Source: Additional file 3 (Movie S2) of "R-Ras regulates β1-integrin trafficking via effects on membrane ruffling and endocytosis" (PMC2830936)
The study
The authors express GFP-tagged forms of R-Ras, a Ras-family GTPase linked to integrin function and cell adhesion, in cultured Cos-7 cells and image them live to learn where the protein is found in the cell and how its distribution behaves over time.

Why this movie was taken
It is one of three companion movies comparing wild-type, constitutively active and dominant negative R-Ras. This one shows the constitutively active form, R-Ras(38V), in which glycine 38 is changed to valine so that GTPase activating protein cannot bind. Cells were transiently transfected for about 24 h. Green is GFP-R-Ras(38V), the only marker. Single panel, widefield epifluorescence, one image every 2 min for 20 min, played at 7 frames/s; the file has 24 frames but only about 11 distinct images. No clock or scale bar is visible in the first and last frames, and the scale is not stated.

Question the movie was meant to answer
Where in the cell is active R-Ras found, and does its distribution change over 20 min, and how?

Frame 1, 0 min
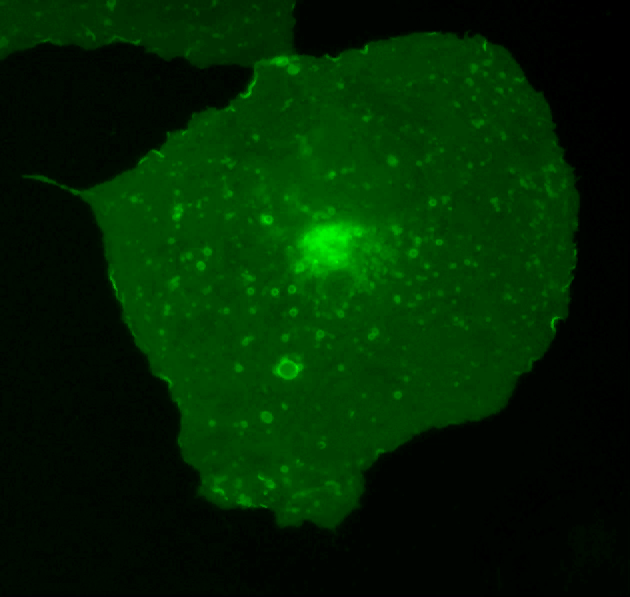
R-Ras is a small GTPase that switches between GDP- and GTP-bound states and, from other work, promotes integrin-mediated adhesion. It is known to attach to membranes through a lipid-modified C-terminal tail, so trafficking helps decide where it can signal. In this Cos-7 cell the 38V mutation blocks GAP-stimulated GTP hydrolysis, keeping the GFP-tagged protein largely GTP-bound. The movie asks which membranes carry this active form and whether it moves between them over 20 min.

At the start, R-Ras(38V) occupies both the cell surface and internal membranes. An even signal fills the spread cell out to its margin, fitting plasma membrane seen from above, although widefield blur and any soluble protein would add to it. Short bright arcs along the edge are probably ruffles or folds, where membrane is stacked. Inside, many scattered vesicles appear as rings with dimmer centres, which places R-Ras on their limiting membrane rather than in their lumen. They are probably endosomes, and the one much larger ring could be a macropinosome or a swollen endosome. The strongest signal is a compact central cluster, probably Golgi or recycling endosomes, which this single marker cannot tell apart. A neighbouring expressing cell shows similar edge arcs and puncta. One frame cannot show which way the vesicles travel.

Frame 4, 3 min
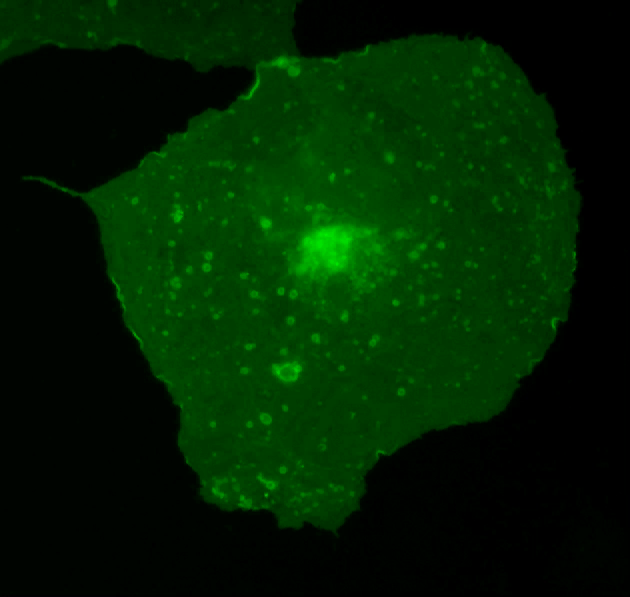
R-Ras(38V) stays on the same set of membranes while the vesicles carrying it jostle and remodel. Many of the larger rings can be matched across the interval: the close pair left of the central cluster and the doublet below it have each shifted only slightly, with no shared direction inward or outward. This fits organelles that are mostly tethered or moving back and forth, probably on cytoskeletal tracks that are not labelled here. Smaller puncta have rearranged too much to follow, so faster transport between images is possible.

The largest ring now looks somewhat flattened. Another ring, right of the cluster, has also lost its dim centre, so movement in depth or during the exposure may explain part of this. Small R-Ras-rich vesicles already lay against its sides at 0 min and still do, so the contacts outlast one interval. A separate ring vesicle on its cluster-facing side has closed from nearly two of the organelle's diameters to little more than one, centre to centre, and may be on its way to join them.

The central cluster keeps its place and dominance, so there is no sign of net redistribution. The cell outline barely moves, but some edge arcs have faded while others persist, as expected if they are small, changing membrane folds.

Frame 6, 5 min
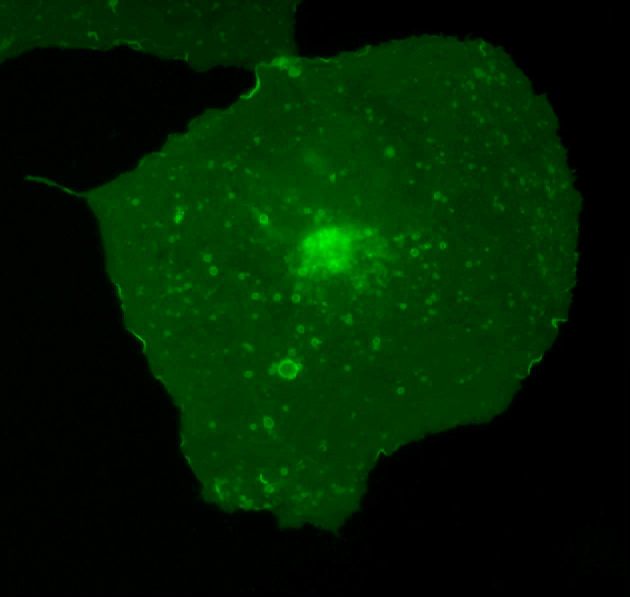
The largest R-Ras(38V)-positive organelle looks round again, so its flattening at 3 min was not the start of collapse. It could have been a brief deformation, relieved as membrane tension evened out; but a second ring, right of the cluster, has regained its dim centre at the same time, so a change in depth or movement could account for some of it. The limiting membrane is now a smooth, strongly labelled ring, and the patches on its shoulders appear as small vesicles pressed against either side. The ring vesicle that was closing in at 3 min now lies about one organelle diameter from it, centre to centre, just clear of the rim. Approach followed by contact would favour docking or clustering of endosomes, although budding is still possible for the others and no fusion is visible.

Other ring-shaped vesicles move only short distances in differing directions: the pair beneath the central cluster separates slightly, while the pair to its left shifts. The cluster itself holds its place, with no net flow toward or away from it. At the nearly stationary cell margin, an arc strengthens along the lower right edge while others along the upper left fade, consistent with local membrane folding.

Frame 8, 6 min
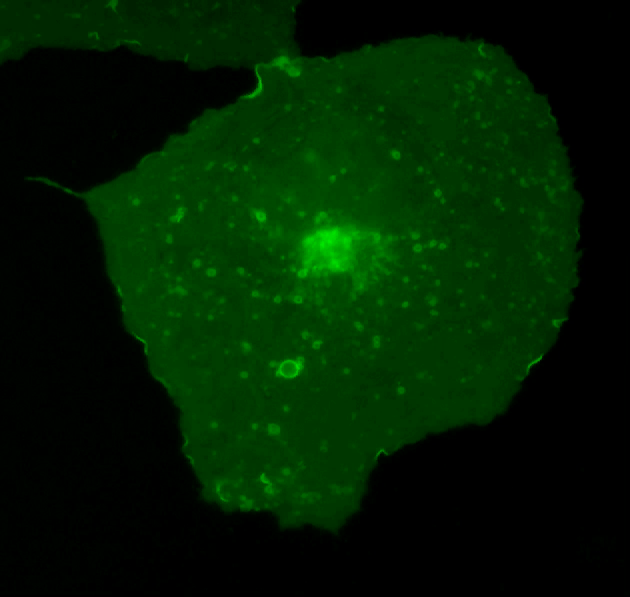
R-Ras(38V) stays on the same membranes, but the organisation around the central cluster looks different. On the cluster's right and lower-right flank, signal that was patchy at 5 min now forms short streaks pointing outward. These are probably tubules or rows of vesicles aligned on cytoskeletal tracks; in other cells microtubules converge near the Golgi and recycling endosomes. A still image cannot show whether cargo is leaving or arriving, and the cluster has neither dimmed nor spread noticeably.

The largest organelle keeps its round, labelled rim and similar diameter while the small vesicles against it change arrangement. A pair now sits at its upper right, and its outer member is probably the ring vesicle that had been closing in, now touching. A vesicle that travels in and stops at the rim is better explained by docking or tethering than by budding, and the organelle has not obviously grown.

Elsewhere, the row of three vesicles beneath the cluster barely moves, while the pair to its left separates a little, so mobility differs between vesicles. At the stationary margin, the lower-right fold straightens, as expected of local membrane remodelling.

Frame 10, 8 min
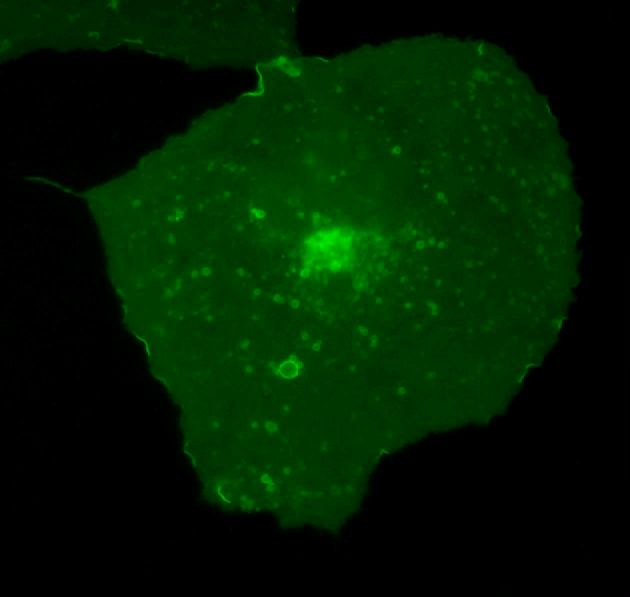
Active R-Ras stays on the same membranes, but the traffic pattern beside the central cluster has proved short-lived. The outward-pointing streaks on its right flank at 6 min have given way to scattered puncta, while the cluster keeps its place and dominance. Tubules may have broken into vesicles, or vesicles lined up on a track may have dispersed. Two-minute sampling cannot distinguish these, and a small focus change could also contribute.

Near the lower edge, a curved R-Ras-rich fold that lay beside a small ring vesicle from the start has rounded up into a compact body touching that ring. This is what a membrane fold curling up and closing into a vesicle would look like, a step toward macropinocytic uptake, although a flattened vesicle turning over would look the same.

The two ring vesicles left of the cluster are close together again, supporting local back-and-forth movement rather than steady transport. The largest organelle remains round and similar in size, but its attached small vesicles are rearranged, with one now on its top, so contact without growth still favours reversible docking or tethering. At the nearly fixed cell edge, the lower-right fold bends again and the fold near the neighbouring cell becomes more kinked, so membrane remodels without net protrusion.

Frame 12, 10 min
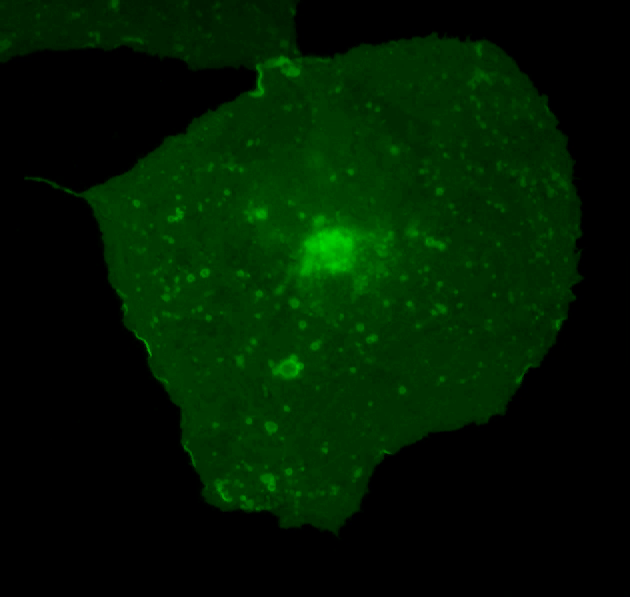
Active R-Ras stays on the same membranes at the halfway point, while individual vesicles move locally. The three vesicles right of the central cluster, spaced out at 8 min, now form a compact chain, probably gathered on one microtubule or tethered together; fusion cannot be resolved. In the row below the cluster, the outer two barely move, but the middle one appears to have shifted toward the cluster, onto a faint streak reaching from its lower-left corner. This fits a short run along a microtubule, although a different vesicle could have come into view.

The largest organelle keeps its size and its small vesicles in nearly the same places, so some contacts last at least two minutes, strengthening the case for tethering. Its thicker rim and the smoother cluster probably reflect a focus shift, since small peripheral puncta sharpen at the same time. With the cluster still dominant and the margin stationary, there is no clear net redistribution of R-Ras.

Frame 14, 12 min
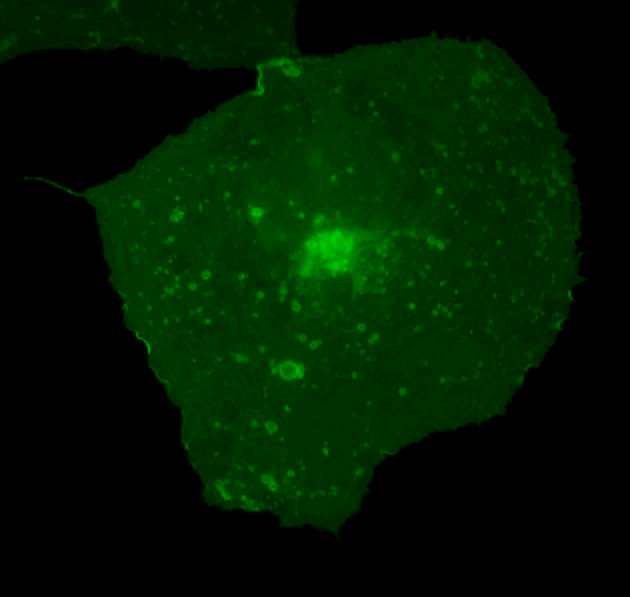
Active R-Ras now marks a fine, nearly straight projection from the upper right flank of the central cluster, pointing toward the vesicle chain seen at 10 min. This is probably a membrane tubule or a file of small carriers along a microtubule, and its direction of traffic is unknown. The chain itself now shows separate small rings, so its members were probably clustered or tethered rather than fused, although sharper focus may help resolve them.

Below the cluster, one ring vesicle has apparently moved outward to lie beside a neighbour that barely shifted, again showing that mobility differs between vesicles. The middle vesicle of the row of three stays near its new position, but the streak beside it is no longer evident, leaving its suggested microtubule run unconfirmed.

The largest organelle has lost the vesicle on its top while others remain at its sides. With no clear enlargement, detachment or sliding around the rim fits better than fusion. The cluster remains dominant and the margin nearly fixed, so R-Ras shows local traffic without net redistribution.

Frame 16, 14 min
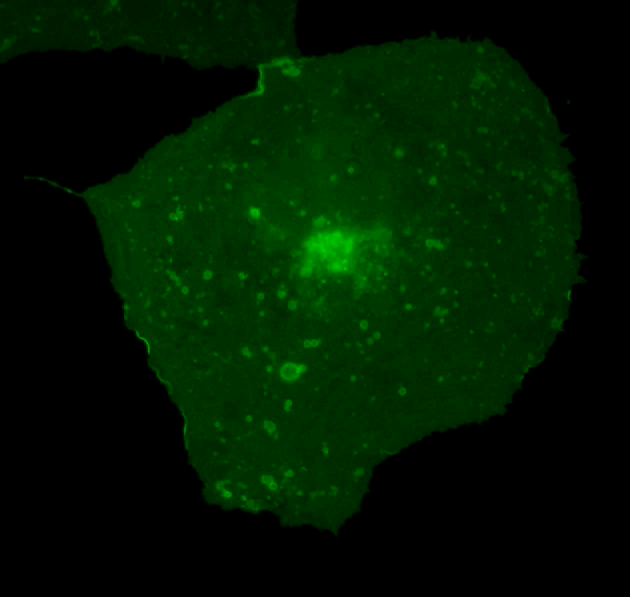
Active R-Ras stays on the same membranes while its carriers keep changing partners. Above the largest organelle, two separate ring vesicles have come together into a doublet. Labelled membrane still divides their dim lumens, so they are touching, probably tethered, and have not visibly fused. To their right, another close pair has separated slightly, so contacts form and loosen within the same two minutes.

Below the largest organelle, an oval R-Ras vesicle has become linked by a fine labelled thread to a small punctum several vesicle widths away. It is probably a tubule drawn out of the vesicle or a file of tiny carriers; in other cells macropinosomes form recycling tubules through a protein that binds microtubule motors (PMC8325962). A crease in the overlying surface membrane could look similar.

The largest organelle keeps a vesicle at its upper right, but the one on its left now sits just clear of the rim. With no clear growth of the large ring, this adds to the case for reversible tethering.

The fine projection from the central cluster is now shorter and broader, through retraction, dispersal or softer focus at its thin end. The cluster remains dominant, and a fold brightens along the lower left margin without advancing the edge, so there is still no net redistribution.

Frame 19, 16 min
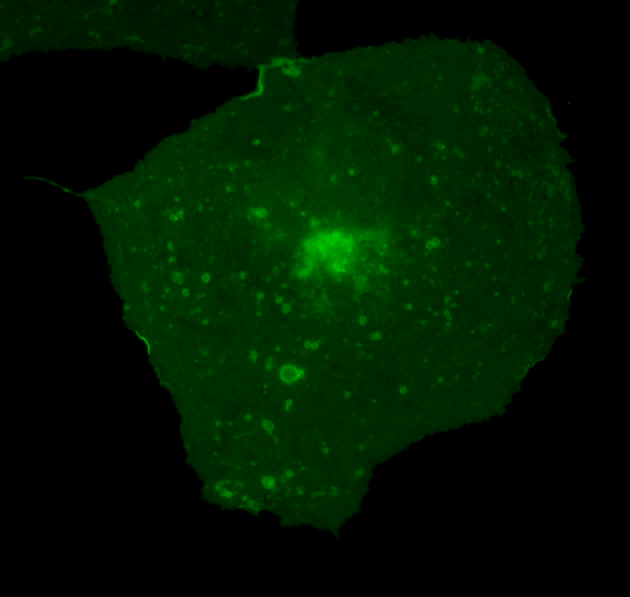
Active R-Ras stays on the same membranes, and its carriers keep pairing, with more contacts tightening than loosening in this interval. The doublet above the largest organelle persists with two distinct lumens, so its members can stay in contact for two minutes without visible fusion. The pair to its right, which had loosened by 14 min, has closed up again, supporting reversible tethering.

Two groupings are less clear. Right of the central cluster, the chain now looks like a larger ring beside a smaller one, and near the lower edge a doublet has become a single rounder body. Either could reflect fusion, but vesicles overlapping in depth would look the same in widefield.

The largest organelle keeps its size while its attached vesicle sits lower on the rim, probably having slid. Two of the three folds along the lower left margin have faded with little edge movement, as expected if stacked membrane flattened. The central cluster remains dominant, so there is still no net redistribution.

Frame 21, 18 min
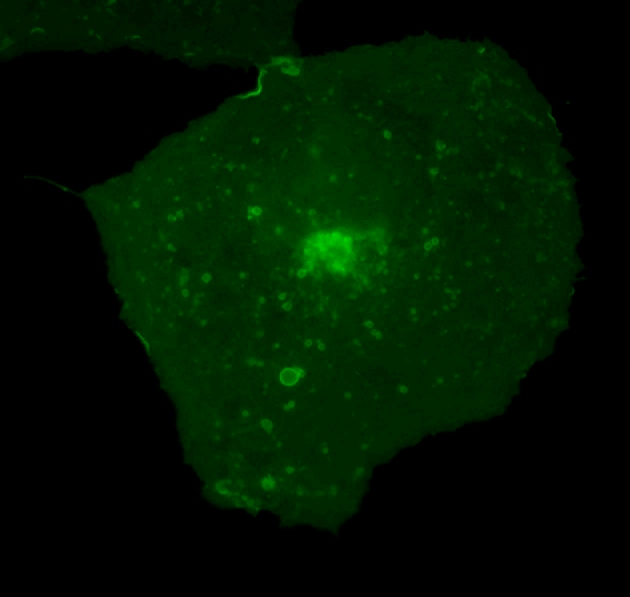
Active R-Ras stays on the same membranes, but the vesicle contacts that tightened by 16 min are only partly undone. The doublet above the largest organelle has come apart into two labelled rings with a clear gap, so its members were tethered or clustered and later released without fusing. Right of the central cluster, the apparent large-and-small pair now resolves into two similar rings, which weakens the fusion reading there and favours overlap in depth. Near the lower edge the outcome differs: the body that replaced a doublet at 16 min is still single and is now almost circular, so fusion is more likely there.

The bright vesicle above the cluster has apparently moved outward by nearly one diameter of the largest organelle, a fast step that suggests motor-driven transport, while a lone ring has drawn up beside the close pair at the lower right of the cluster. The oval vesicle below the largest organelle still carries its fine thread, so that connection lasts several minutes.

The largest organelle keeps about the same size with a small vesicle at its upper right. Sharper focus on its rim may also explain the ring that reappears at the cluster's lower-left corner. The cluster remains dominant and the margin nearly fixed, so exchange of partners continues without net redistribution of R-Ras.

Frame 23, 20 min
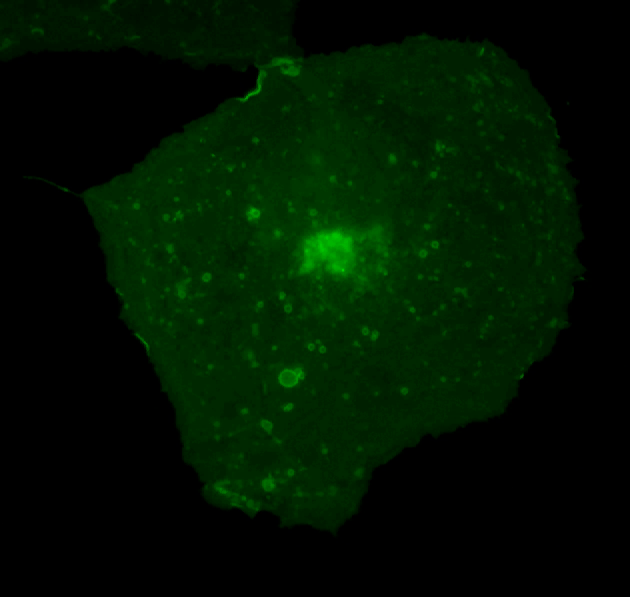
Active R-Ras ends the 20 min on the membranes where it began, while its carriers are still changing partners. The two rings right of the central cluster, touching at 18 min, now stand apart with intact rims, so they were tethered or overlapping and the fusion reading at 16 min is unlikely for them. The body near the lower edge, by contrast, remains single after four minutes, which keeps fusion as its best explanation. The pair above the largest organelle barely shifts.

A bright vesicle above the cluster has apparently moved back to about where it lay before its outward step at 18 min. This is a return trip rather than delivery to the centre, although a similar vesicle could have replaced it. The oval vesicle below the largest organelle still carries its thread, and a second short one points toward the lower edge.

The ring at the cluster's lower-left corner is again indistinct; because it has come and gone at the same spot before, it has probably left focus. The largest organelle keeps its size with small vesicles at its upper right, so long contact has brought no clear growth.

The cluster remains dominant and the margin nearly fixed. Locked in its active form, R-Ras therefore shows a stable overall distribution on moving carriers. Balanced exchange between membranes would look the same here, and photobleaching would be needed to detect it.

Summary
R-Ras is a lipid-anchored GTPase, so the membranes carrying it set where it can signal. The 38V mutation blocks GAP-stimulated hydrolysis, keeping the protein largely GTP-bound. From 0 to 20 min, active R-Ras marked the same compartments: the spread cell surface and its edge folds, a dominant central cluster (probably Golgi or recycling endosomes, both of which carry the palmitoylated relatives H-Ras and N-Ras, PMC8010249), and scattered ring-shaped vesicles, probably endosomes, labelled on their limiting membranes.

The pattern was steady but its carriers were not. Vesicles moved short distances in varied directions. One closed in on the largest organelle from 0 to 5 min and probably touched it by 6 min. Vesicles right of the cluster gathered at 10 min, overlapped at 16 min and stood apart at 20 min; a doublet above the largest organelle formed by 14 min and separated by 18 min. A vesicle above the cluster stepped outward at 18 min and was back by 20 min. Two events were less reversible: near the lower edge a curved fold rounded into a body by 8 min and merged in outline with a neighbouring ring from 16 min on, and an oval vesicle held a fine thread, probably a tubule, from 14 to 20 min. The largest organelle kept its size while drifting about half its diameter away from the cluster after 10 min. Edge folds came and went, and the cell's area changed by less than 1%.

The tracks and motors are not labelled. A companion movie captioned as 2,3-butanedione monoxime treatment of R-Ras(41A) cells shows vesicle movement largely stopping, which the authors read as actin dependence, so microtubule runs are only one possibility here.

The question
Active R-Ras is found at the cell surface, on a central perinuclear-type cluster and on vesicle membranes, with no clear net shift between them over 20 min while carriers rearrange locally. Surface signal falls by about 40% and the cluster by about 25%, so the cluster looks relatively brighter, from 3.4 to 4.3 times the surface. This is not good evidence of redistribution: the dimmer neighbouring cell lost about half its signal, as a falling background would produce, and allowing for that leaves the cluster within about 10% of expectation. Smaller shifts could be hidden.

The movie answers the question partly. It shows that the broad pattern is stable and vesicles are mobile. It does not identify the compartments, separate surface from soluble signal, or establish net traffic direction, because there is one marker, widefield blur and two-minute sampling. A cell in the companion file captioned R-Ras(41A), the dominant negative form, also has a bright centre, rings and edge folds, so these sites are not obviously specific to the active state; many cells would need to be compared.

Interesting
1. The largest organelle, about three times as wide as typical rings, lasts 20 min without obvious growth, usually with small vesicles at its rim. Tethering that rarely leads to fusion, or balanced fusion and budding, could explain this. I am confident of its persistence, not its identity. The study's own supplement reports that all large Lysotracker-positive compartments in its wild-type and 38V cells contained R-Ras, so a late endosome or lysosome joins macropinosome as a candidate. Dextran, Rab5, Rab7 and Lysotracker would test this.

2. The fold that rounds up near the lower edge, then joins a ring, could be uptake followed by fusion. The combined signal was kept through the joining and the body stayed single for four minutes, but stacking in depth is not excluded. Confidence is moderate. The study's supplement describes wild-type R-Ras ruffles giving way to vesicles. Fluid-phase dye and confocal stacks would decide.

3. The fold beside the neighbouring cell persists for 20 min, but so does one on the free left margin from 3 min, so cell contact is not required for a stable fold. Adhesion or local actin could hold both. A general membrane marker with paxillin and actin would separate stacked membrane from R-Ras enrichment.

4. Small spikes along the right margin become more prominent from about 10–14 min. They could be retraction fibres from slight withdrawal or a response to illumination. Confidence is low; varied light doses would test it.

